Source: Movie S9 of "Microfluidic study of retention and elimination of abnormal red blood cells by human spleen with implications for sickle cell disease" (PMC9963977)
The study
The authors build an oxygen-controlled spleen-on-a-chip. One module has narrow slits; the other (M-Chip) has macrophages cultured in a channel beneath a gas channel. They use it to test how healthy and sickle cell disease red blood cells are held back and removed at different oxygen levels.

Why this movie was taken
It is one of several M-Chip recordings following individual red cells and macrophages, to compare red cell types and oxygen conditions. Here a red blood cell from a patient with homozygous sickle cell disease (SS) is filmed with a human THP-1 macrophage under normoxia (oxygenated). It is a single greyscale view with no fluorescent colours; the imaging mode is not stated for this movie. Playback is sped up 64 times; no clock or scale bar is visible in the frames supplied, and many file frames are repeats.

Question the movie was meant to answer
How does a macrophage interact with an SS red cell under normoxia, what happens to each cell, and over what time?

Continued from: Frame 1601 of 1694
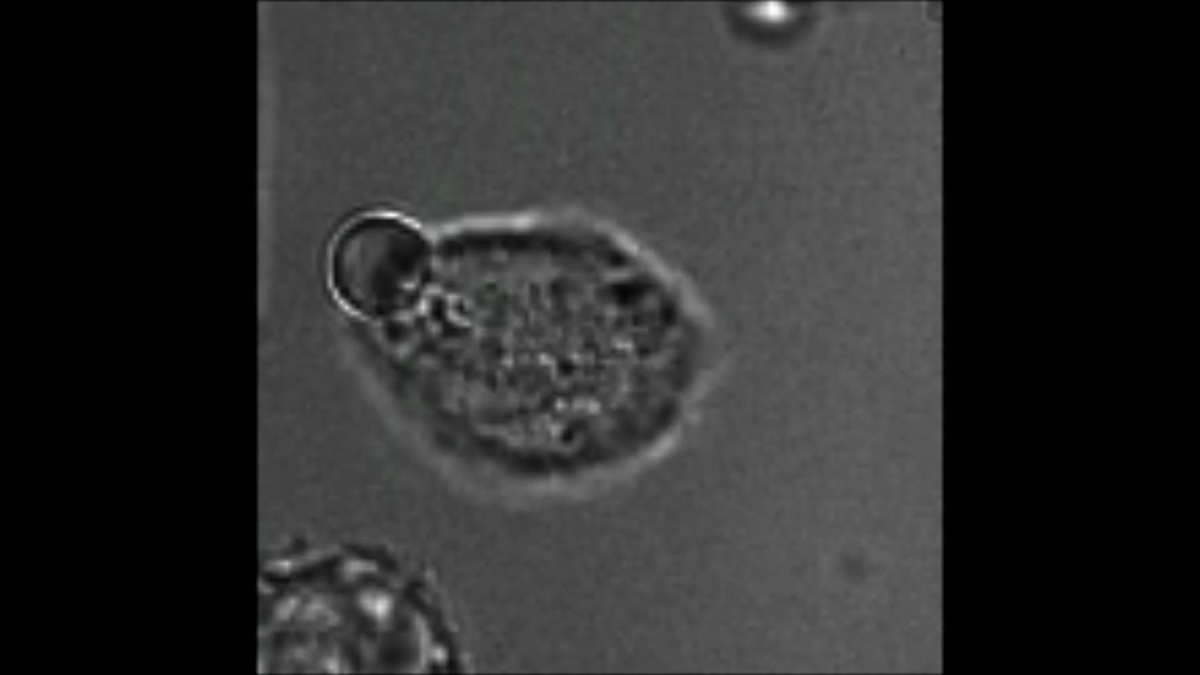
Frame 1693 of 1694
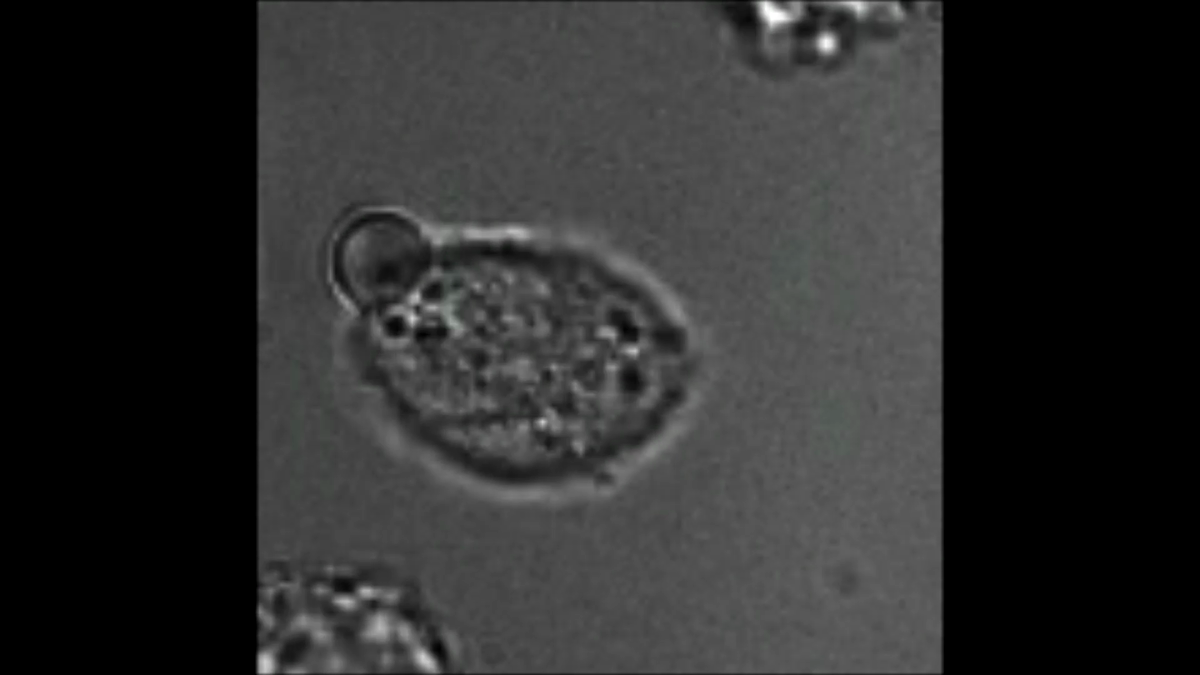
The macrophage ends the recording still gripping the SS red cell without engulfing it. The irregular, granular overlap at the red cell's near side largely clears by mid-interval. The red cell then keeps a round outline, dark interior and free outer side, so the irregular contact edge in my last note was more likely temporary overlap than lasting damage.

Behind the contact, dark bodies become distinct and stay clustered to the end, while the macrophage builds a blunt shoulder just below the target. Vesicles are probably being directed toward a renewed protrusion, though sharper focus helps reveal them and no ingested fragment is seen. The opposite end draws in slightly and rounds, perhaps by cortical contraction.

Across the movie, adhesion outlasts many reversible probes, and the red cell's early rounding is its one lasting change: it ends about a quarter narrower than it began. In another SS recording under normoxia (Movie S7), a similar cone and rounding are followed by full uptake, so this macrophage probably began phagocytosis and then stalled. Weak "eat me" signalling, CD47–SIRPα restraint or a soft target that yields instead of entering could explain the stall, but one pair cannot decide. Frame number and playback speed alone do not give the elapsed time.

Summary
Splenic macrophages decide whether to remove red cells by weighing "eat me" signals against restraints such as CD47–SIRPα. Here, a THP-1 macrophage binds an oxygenated SS red cell, attacks and rounds it, then probes it repeatedly without engulfing it. Times are file frames, because the original frame interval is unknown.

From frames 1 to about 405 the contact stays narrow. A notch and then a cone-shaped streak at 406–412 suggest local force on the red cell. Between about 450 and 505, granular macrophage material presses into the contact side while the red cell becomes smaller, rounder and darker, as a flattened cell pulling into a sphere would. It pales after 514 as its rim switches with focus and is dark again by 721, so lysis is not shown. From 721 to 1601, the macrophage front repeatedly spreads beneath or across the near side and withdraws, consistent with actin assembling and disassembling; focus changes create or exaggerate some advances, including those at 1069 and 1225. At 1693, the macrophage still holds the red cell, whose outer side is free.

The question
The movie answers partly. Under normoxia, this macrophage keeps contact with the SS red cell from frame 1 or soon after until 1693, rounds it early, and does not complete engulfment. The macrophage stays intact and active; the red cell is not shown to lyse, though some haemoglobin loss remains possible because focus alters its darkness. Other recordings show what completion looks like. In Movie S7, also an SS red cell under normoxia, a similar cone at about frame 301 is followed by rounding by about 370 and a red cell inside the macrophage by about 541–631. Here, nearly 1,300 frames pass after the cone without uptake, which fits a prolonged, stalled phagocytosis, provided the two files run at similar frame rates. Elapsed time cannot be given from playback speed alone. One pair cannot show how oxygen or SS disease affects uptake.

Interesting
1. The red cell's mean diameter falls by about a fifth in roughly 55 frames (450–505), and it ends about a quarter narrower than at the start. A disc of ordinary red cell volume would narrow about this much on becoming a sphere, and the simultaneous darkening under an unchanged rim supports thickening. I am confident of the narrowing, and moderately confident that it is rounding rather than volume loss. The spare membrane could be folded, shed or nibbled off. In human spleen, red cells that have lost more than about 18% of their surface area are retained (PMC3610737), so a red cell that escaped in this state would probably be trapped at a slit. A membrane dye with three-dimensional imaging would test this.

2. The macrophage's probes repeatedly retract without loss of contact, suggesting that adhesion, target deformation and cup closure have separate thresholds. My confidence is moderate. In macrophages fed antibody-coated gel particles, softer targets gave more failed uptake, with partial eating attempts and sudden release (PMC8585483). Live actin and myosin imaging with CD47 blockade, added antibody or stiffened red cells would test whether restraint, weak activation or target softness stalls uptake.

3. Dark bodies cluster behind the contact at 1693, and larger ones collect at the macrophage's opposite end after about 1270. Small dark bodies lie at both sites before the red cell is attacked, so darkness alone does not mark ingested red cell material. My confidence in any identity is low. Lysosome markers and a red cell membrane label would distinguish vesicles from fragments.

